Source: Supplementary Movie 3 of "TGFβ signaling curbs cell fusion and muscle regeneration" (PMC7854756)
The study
The authors grow primary myoblasts from satellite cells of adult wild-type (C57Bl6/N) mouse hindlimb muscle, induce them to differentiate, raise or block TGFβ signalling, and test what this does to cell movement, cell-cell contact and cell fusion.

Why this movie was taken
It is the untreated control for the later of two filming windows; a matching movie shows cells given TGFβ1 protein. Cells were seeded at 10,000 per cm², a low density chosen so that individual cells and their contacts could be followed, and switched to differentiation medium. Filming began 36 h later and lasted 24 h, with one image every 15 min at ×10 magnification. It is a single brightfield panel with no fluorescent marker, so nuclei and membranes are not labelled. No clock is printed; some frames in the file are repeats (about 97 of 167 are distinct). Scale bar (white line) 400 µm.

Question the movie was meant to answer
In untreated cultures during this window, how do the muscle cells behave, how often do they touch one another, and what, if anything, follows a contact?

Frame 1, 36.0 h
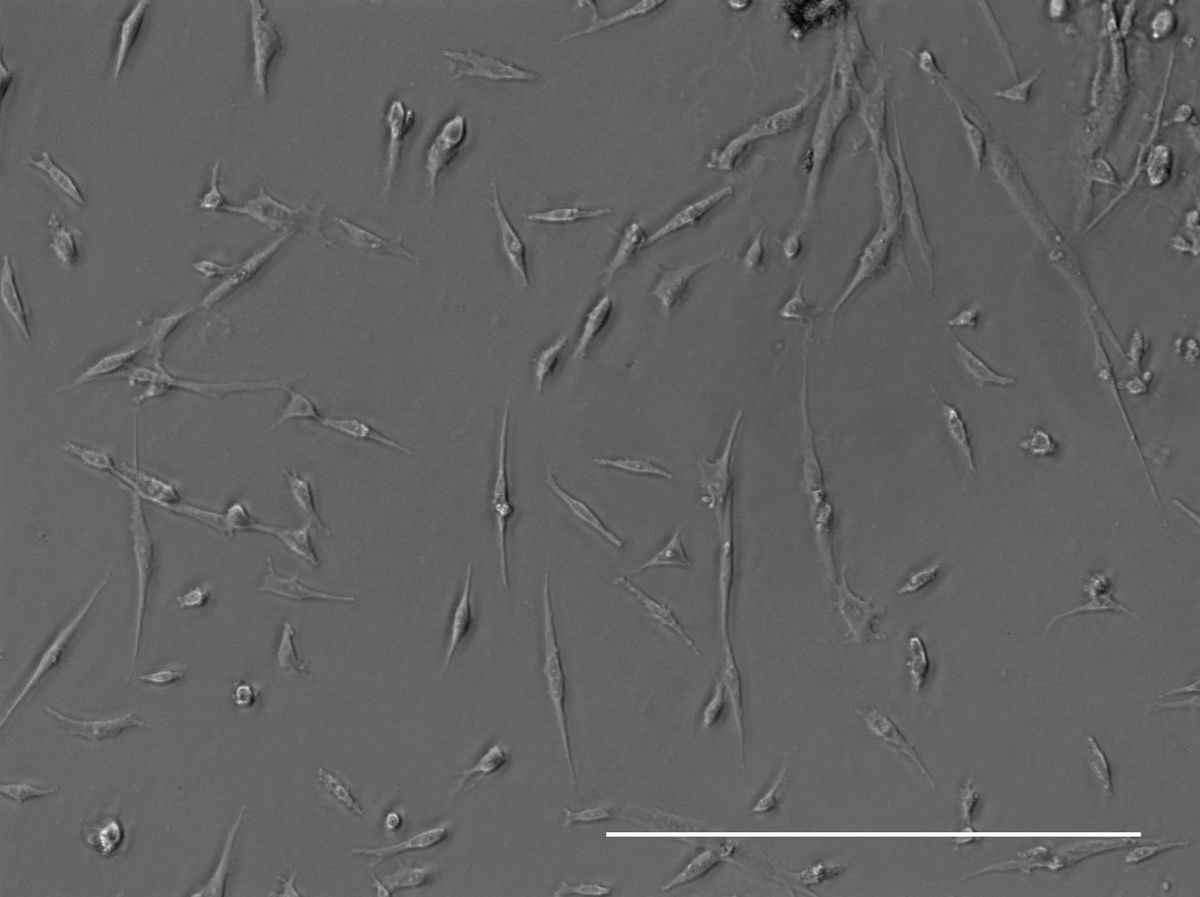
These are primary myoblasts, the progeny of muscle satellite cells, 36 h after the switch to differentiation medium. In such cultures, low mitogen supply makes myoblasts leave the cell cycle and become elongated, fusion-competent myocytes. These migrate, adhere through cadherins, remodel actin at the contact, and merge their membranes using the fusogens Myomaker and Myomixer, first with each other and then with growing myotubes. TGFβ signalling could act on motility, contact or the merger itself. This untreated culture sets the baseline, and low density makes each encounter countable.

The population is already mixed. Most cells are still single spindles or small triangular cells roughly 50–100 µm long, separated by bare substrate, so they must migrate or extend processes to meet. Others touch end to end or side by side in chains, and several converge on a clump of dark material. A few are much larger: one broad, smooth-sided cell tapers over nearly 400 µm, with small cells lying along its flank and near its far end. It is probably a myotube formed by earlier fusion, though its nuclei are unlabelled and close alignment could mimic one cell. Scattered rounded, granular cells are probably dying or poorly attached. A still frame cannot tell adhesion from fusion; that needs contacts followed over time.

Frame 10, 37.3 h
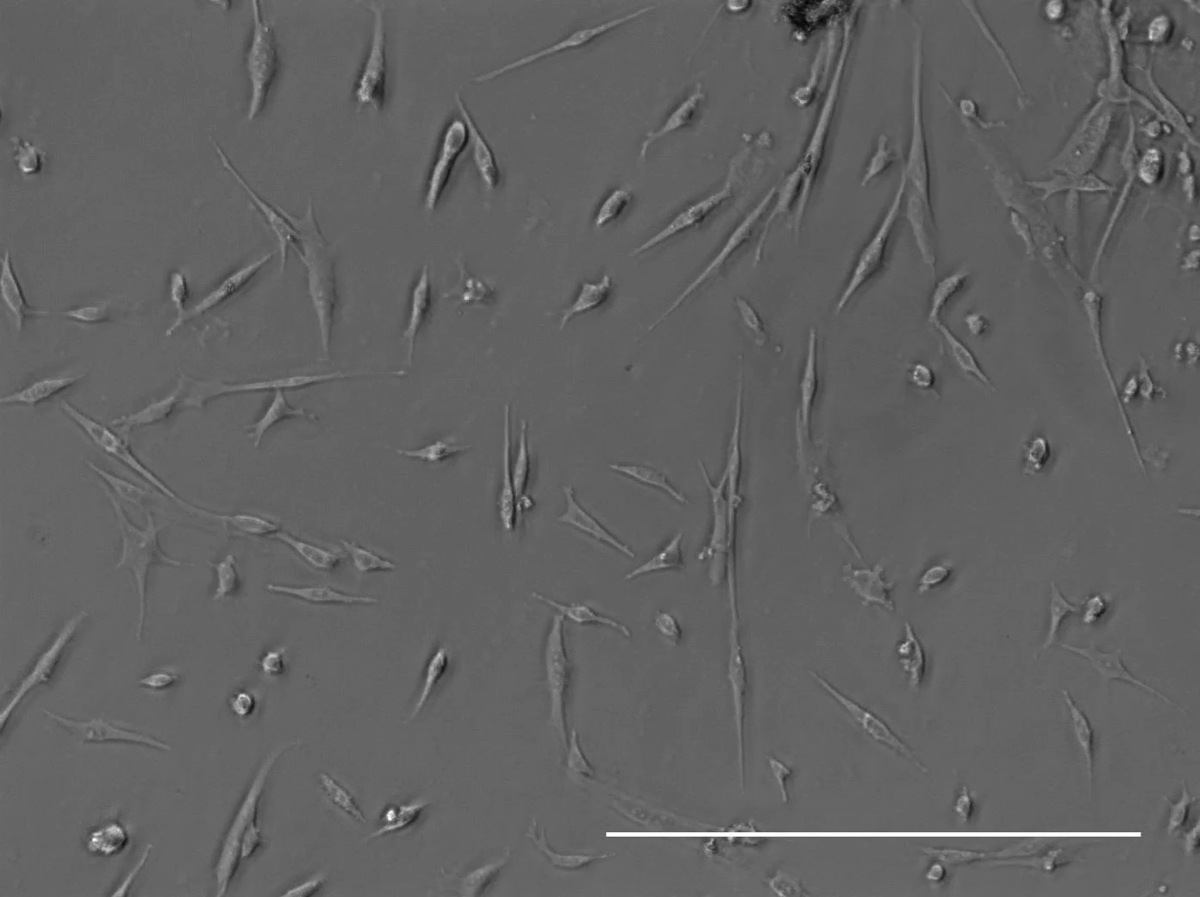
The myocytes are highly motile, and most of their early contacts are reversible. On one side of the field, the branching chain of touching cells breaks up within about half an hour: its members retract processes and reorient, while a neighbouring end-to-end chain persists with some rearrangement. A small cell then meets a long spindle that has left the broken chain and lies against it; another nearby cell touches its flank and moves away. Near the centre, a small cell migrates to a bipolar spindle, elongates and aligns along it, yet both outlines remain distinct after roughly 40 min.

Adhesion and alignment therefore occur without evident fusion so far, probably because adhesions turn over faster than many pairs can assemble a fusion-competent, actin-rich contact.

The presumed myotube now has a flatter, fainter proximal part and a separately outlined spindle at its far end, so its earlier length probably included at least one aligned cell.

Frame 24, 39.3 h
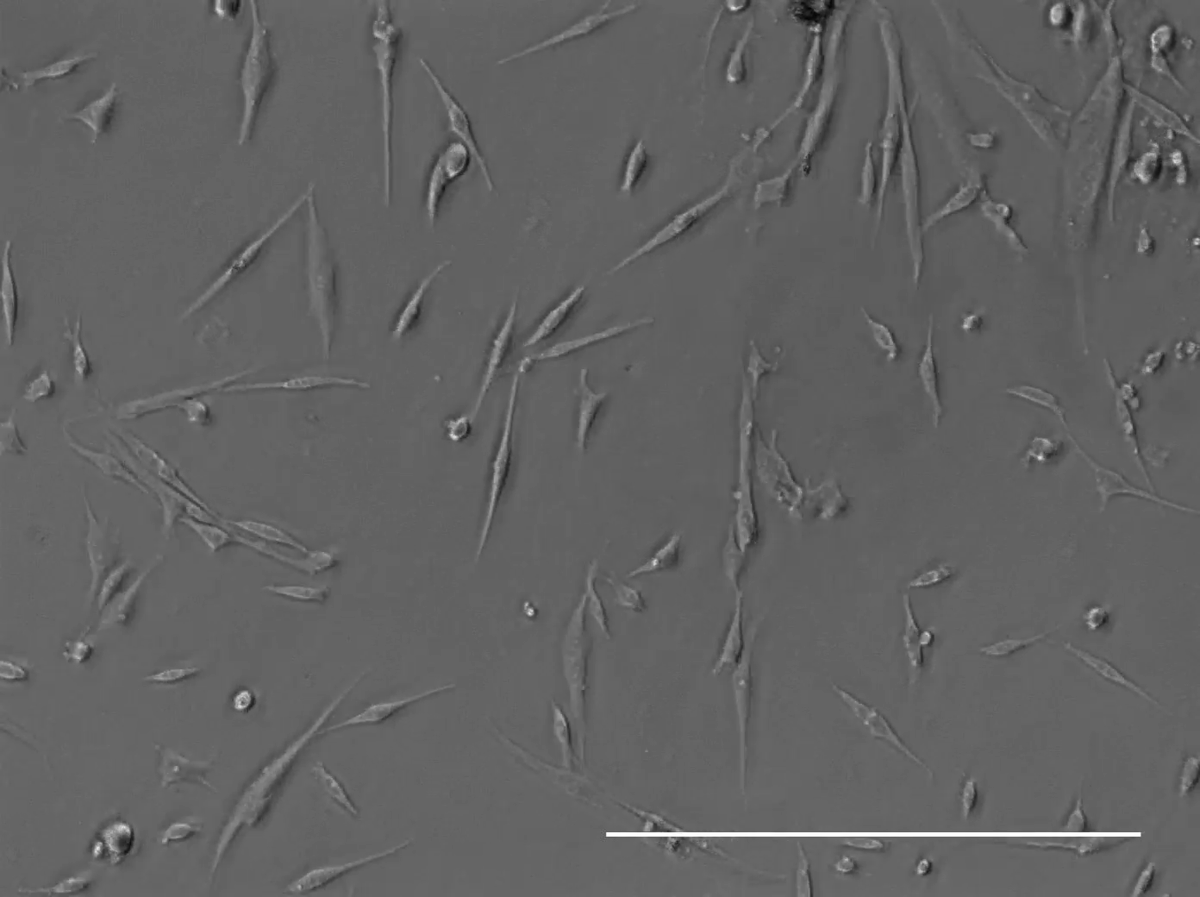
The myocytes are still exchanging partners, but some adhesive groups now outlast their individual contacts. In the persistent chain, spindles slide into a side-by-side bundle. A cell leaves its end by about 38 h, wanders free for roughly half an hour or more, then touches the end again by 39.3 h. A tip contact between a long spindle and a neighbour lasts more than 1.5 h before it releases. Near the centre, several cells migrate together and elongate into a tip-to-tip cluster. Cadherin adhesion and cytoskeletal tension probably hold and align these cells, but prolonged touch alone does not commit them to fuse.

Beside the bottom edge, a small cell on the flank of a larger spindle is no longer separately outlined, leaving one longer, broader cell. This is a candidate fusion, though overlap or departure between images could explain it.

The spindle beyond the presumed myotube has separated, supporting the view that its apparent length included an unfused neighbour.

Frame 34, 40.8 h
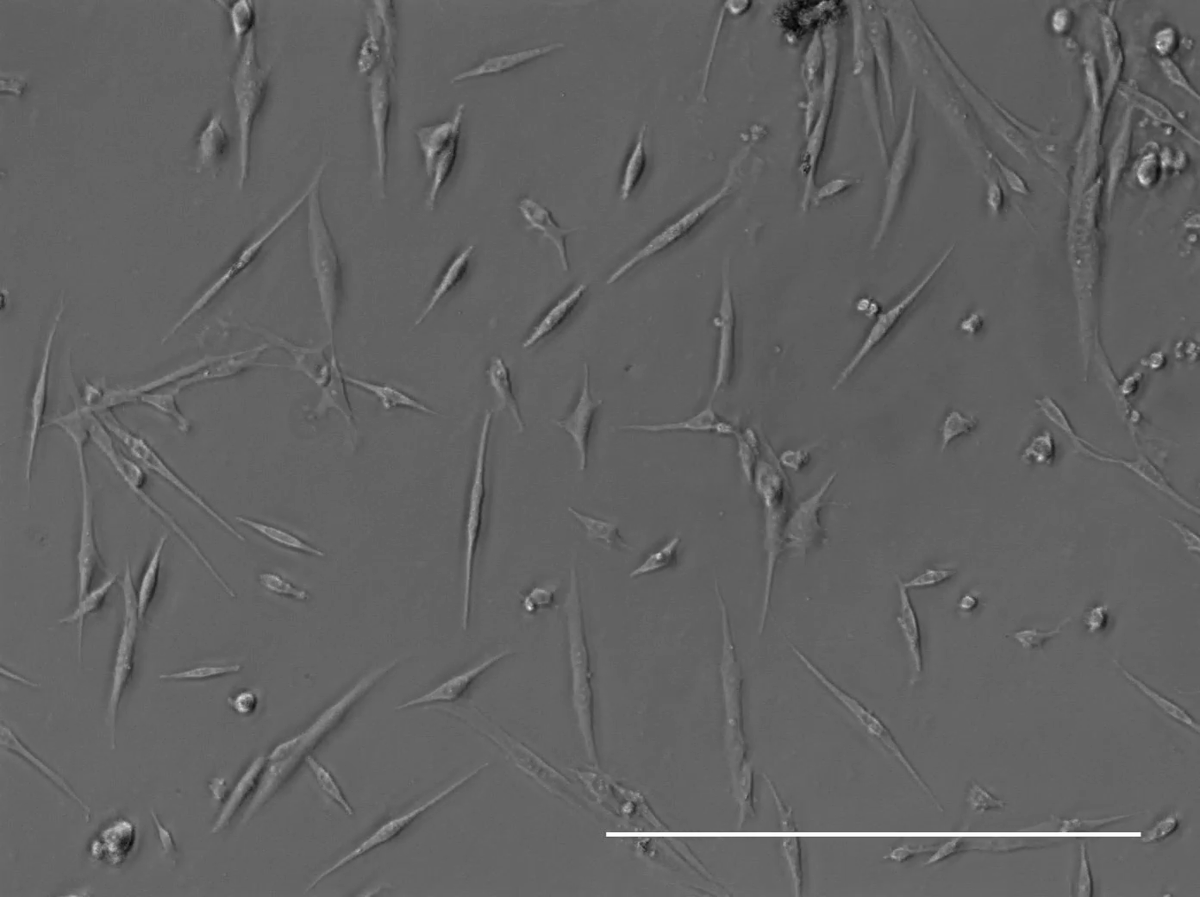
The myocytes keep remodelling their contacts, and groups that seemed stable now come apart. The central tip-to-tip cluster loosens by about 39.8 h and its members become separate spindles, while the side-by-side bundle opens into cells radiating from a shared node after one leaves its far end. Even prolonged alignment is therefore reversible, probably because traction from migration can overcome adhesions not yet committed to fusion.

New links form meanwhile. Two spindles stay joined at one tip throughout. The broader one briefly touches a neighbour with its free end and releases it; by 40.4 h arriving cells meet that end, and a small wandering cell settles there, linking the groups. Outlines remain traceable, so this is network assembly without clear fusion.

Some earlier fusion is visible, however: beside the rounded cells to the right of the dark clump, a broad flat cell shows at least three oval nuclei in a row, one behind the other, with no boundary between them. It is most simply a myotube that formed before this interval.

At the earlier candidate fusion near the bottom edge, a separate spindle now lies along the large cell. It is probably a newly arrived neighbour, but re-emergence of the hidden cell is possible, so that candidate is weaker.

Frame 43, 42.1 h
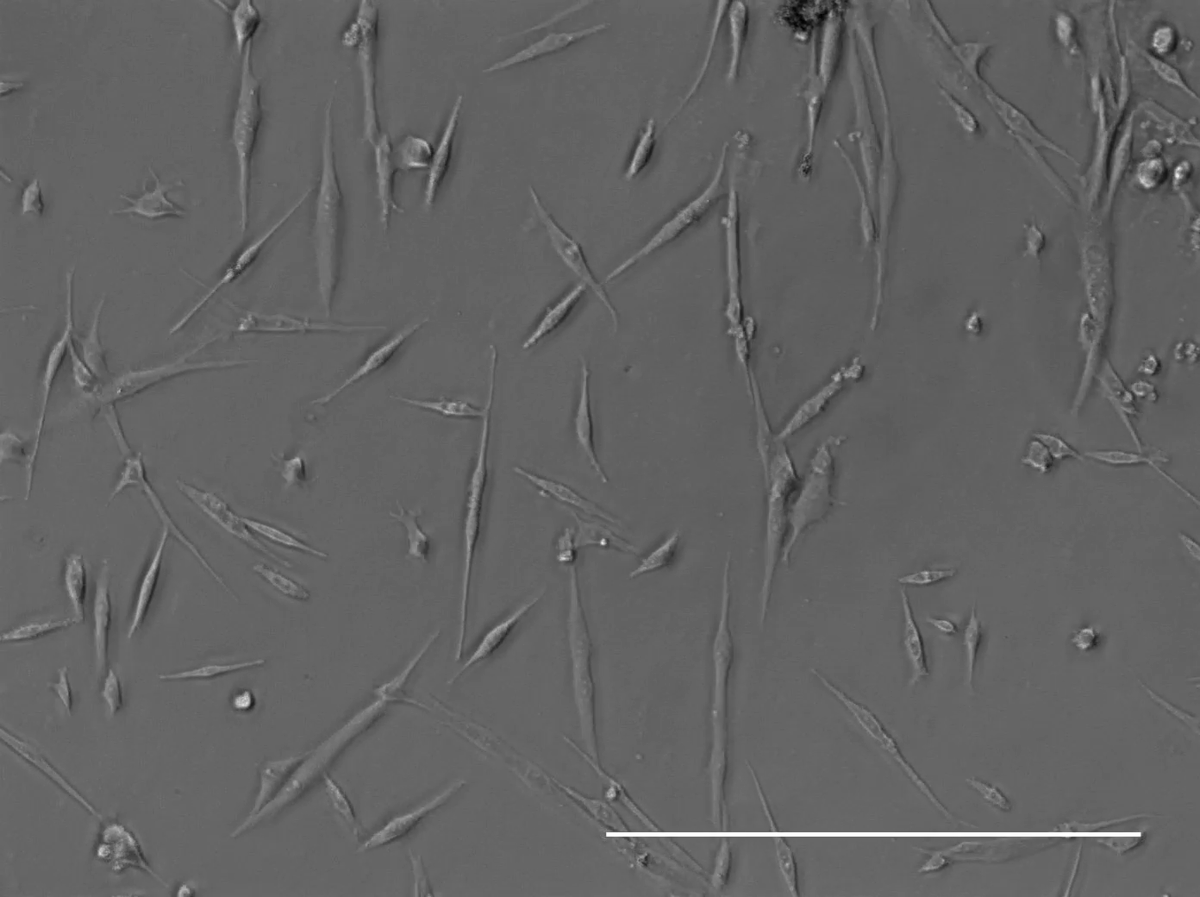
The myocytes trade one network for another, so many contacts last no longer than it takes a cell to retract a process. The bridge assembled by 40.8 h fails first: by 41.2 h the broad spindle has withdrawn its tip, and by 41.5 h the bridging cells have separated and the broad cell is spindle-shaped again after briefly flattening. The radiating node also loses branches, while a small cell settles on one remaining process. This pattern suggests that contractile traction still exceeds adhesion at many junctions.

Near the centre the opposite occurs. A spindle and a small rounded cell join the loosened group end to end, another spindle reaches its shoulder, and a chain over 300 µm long persists to 42.1 h. Nearby, a compact cell elongates and crosses two other spindles where they meet.

Cell bodies remain traceable along these links, so I see assembly and reversal but no convincing fusion. The large cell near the bottom edge still has a distinct cell on its flank, leaving that earlier candidate unsupported. Its upper end meets a long, pale, very flat cell in which more than one nucleus is visible; that cell is probably another myotube, already formed when the two touch.

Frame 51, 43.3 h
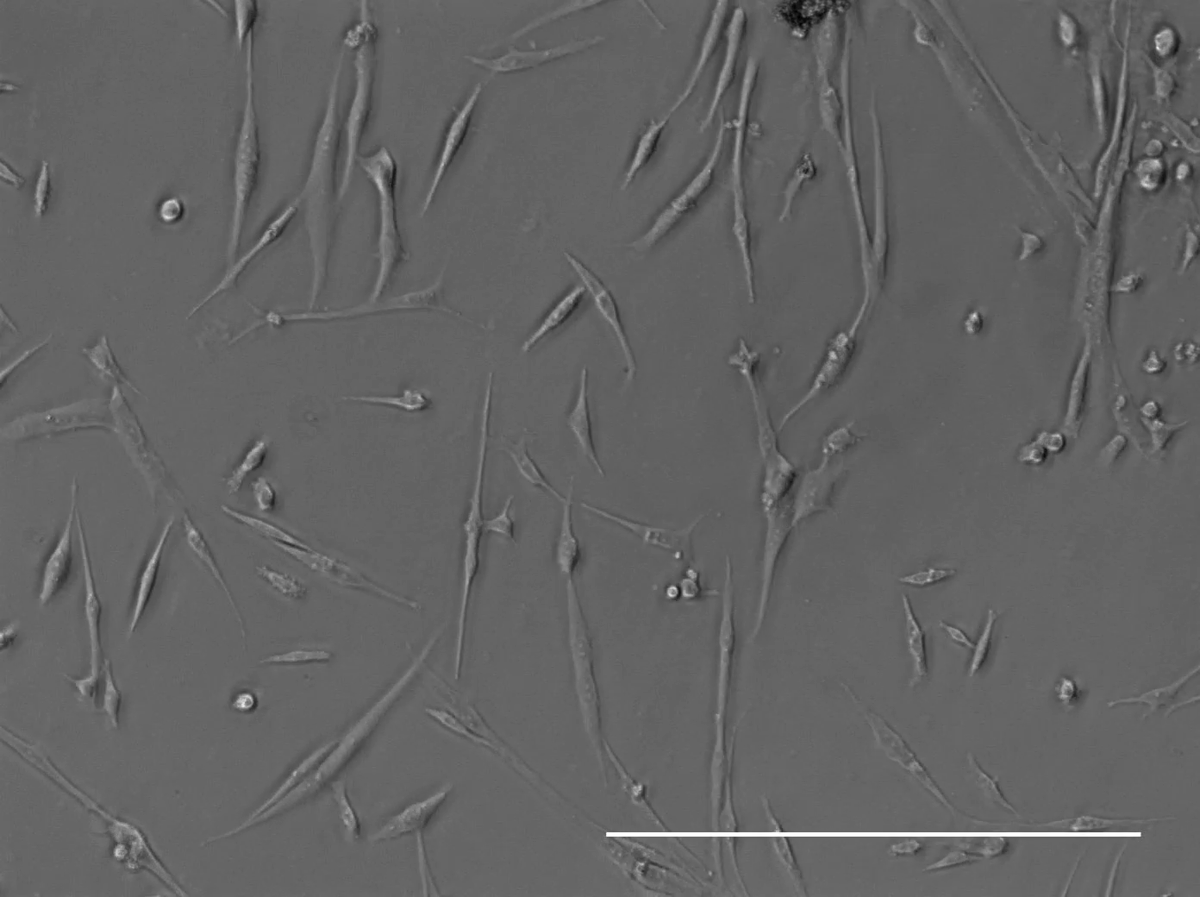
The myocytes keep exchanging partners, but the radiating node yields a new fusion candidate. Its thin downward branch broadens into a cell body while the flat cell crossing it extends away and withdraws its opposite arm by 43.3 h. The two broad bodies now meet at an elbow with no clear boundary. Fusion is possible, but they crossed as an X until about 43 h, so overlap and redistribution of cytoplasm could explain this. The small cell on that branch elongates and slides toward its tip, still separately outlined.

The central chain does not last. Its upper spindle separates by about 43 h. The shoulder spindle links end to end with a long process from the neighbouring group as early as 42.3 h, lets go of the chain around 42.8–43 h, then touches it again by 43.3 h, so one cell holds two groups in turn. Elsewhere, a rounded cell spreads into a spindle and reaches a horizontal cell by 43.1 h, consistent with renewed adhesion.

A star-shaped cell becomes a spindle, retracts and rounds up by 43.1 h, either entering division or detaching; its fate should distinguish these.

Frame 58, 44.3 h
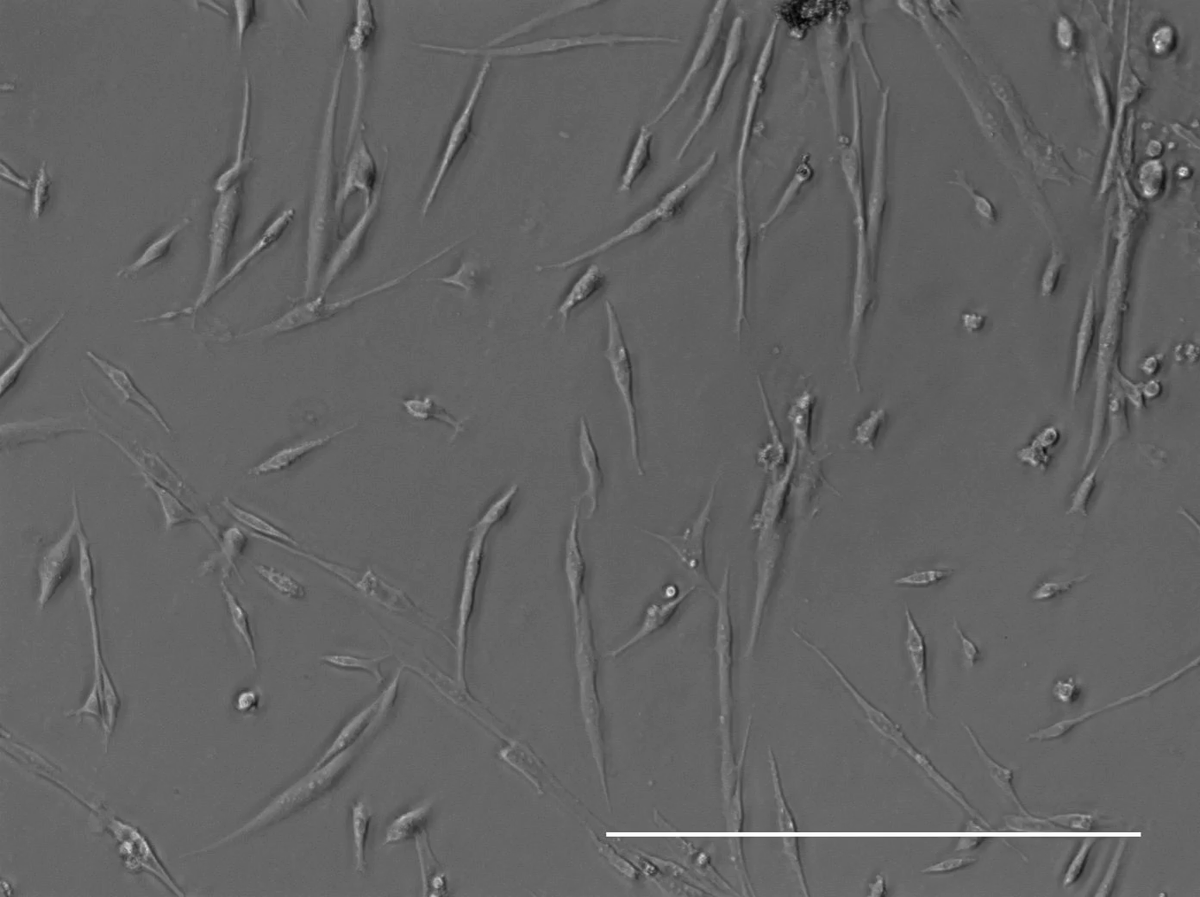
Some cells are still cycling. A rounded cell near the upper-left spindles becomes a doublet by 43.6 h, and the two spread apart by 44 h. This is most simply division, so its growth arrest was incomplete, though it may not be myogenic. By 44.3 h one apparent daughter is a spindle and the other probably lies on a neighbour's flank. Another rounded cell, below, stays rounded.

Contacts still turn over quickly. A small cell bridges a horizontal cell's thin process and a spindle tip at 43.9 h, shifts toward the horizontal cell as the spindle link breaks, and is free of both by 44.3 h, consistent with tension exceeding adhesion.

Near the centre, a small cell on a spindle's flank elongates as that spindle withdraws its upper process; by 44 h the two form one bent outline. Fusion is possible, but end-to-end alignment would look similar. The elbow candidate weakens: the oblique body thins and its tip extends past the crossing, favouring overlap.

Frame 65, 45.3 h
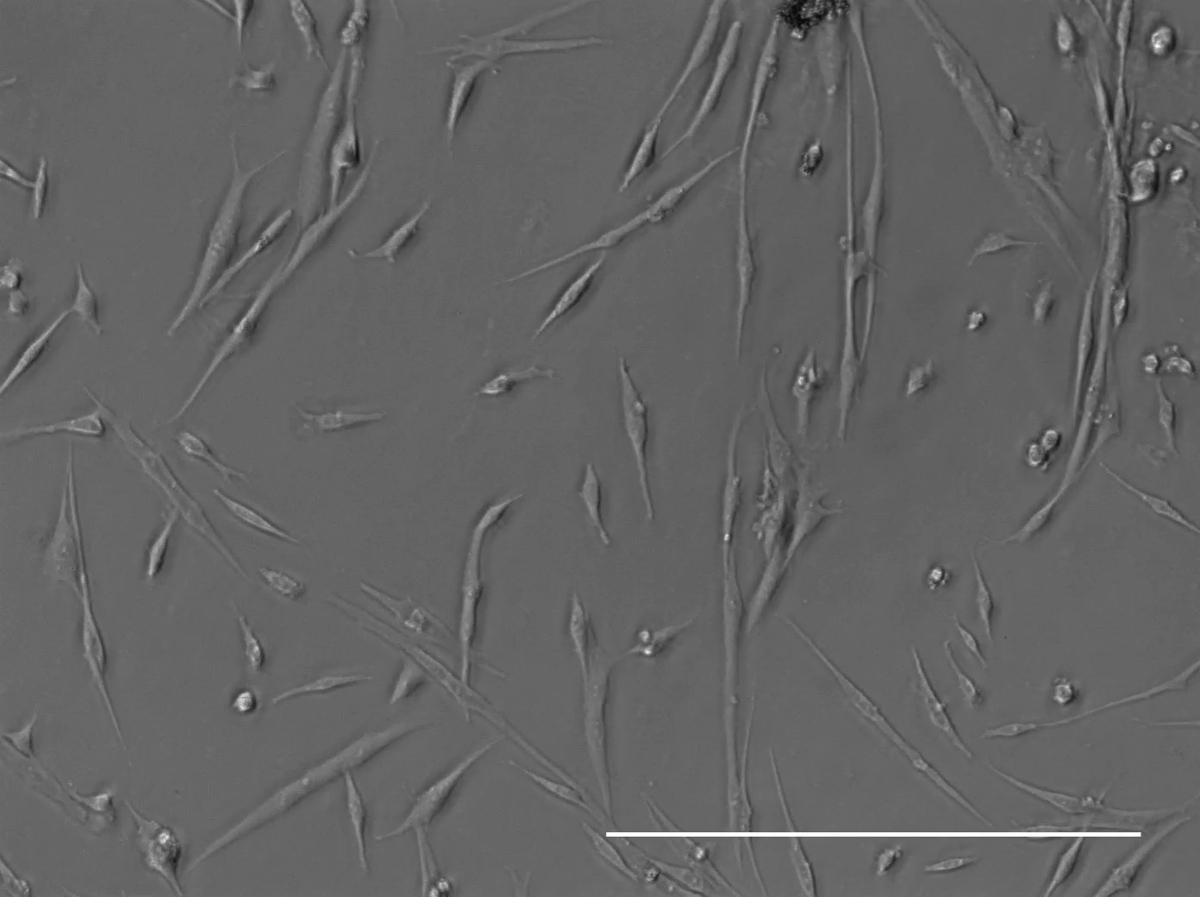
The myocytes pull a long chain apart while building a new end-to-end pair, so the balance between traction and adhesion still decides most contacts. The flat diagonal chain on the left thins by 44.6 h and has split by about 44.8 h, probably because its members pull in opposite directions, showing that its length came from linked cells.

Above it, the cell lying across several spindle tips withdraws its long process and spreads a flat front away from it. By 45 h it has swung into line with one spindle. Two swellings joined by a narrow neck favour alignment over fusion, though no boundary is resolved. Its tip touches a small cell and releases it by 45.3 h.

Near the centre, a long outline resolves into two cells, whereas the bent outline noted earlier appears to persist, keeping that candidate open. Near the bottom edge, the large cell's flanking neighbour slides along it to its upper end by 44.8 h and lies beyond that end as a small separate cell by 45 h. The large cell keeps a smooth outline, so the neighbour used it as a track and did not fuse.

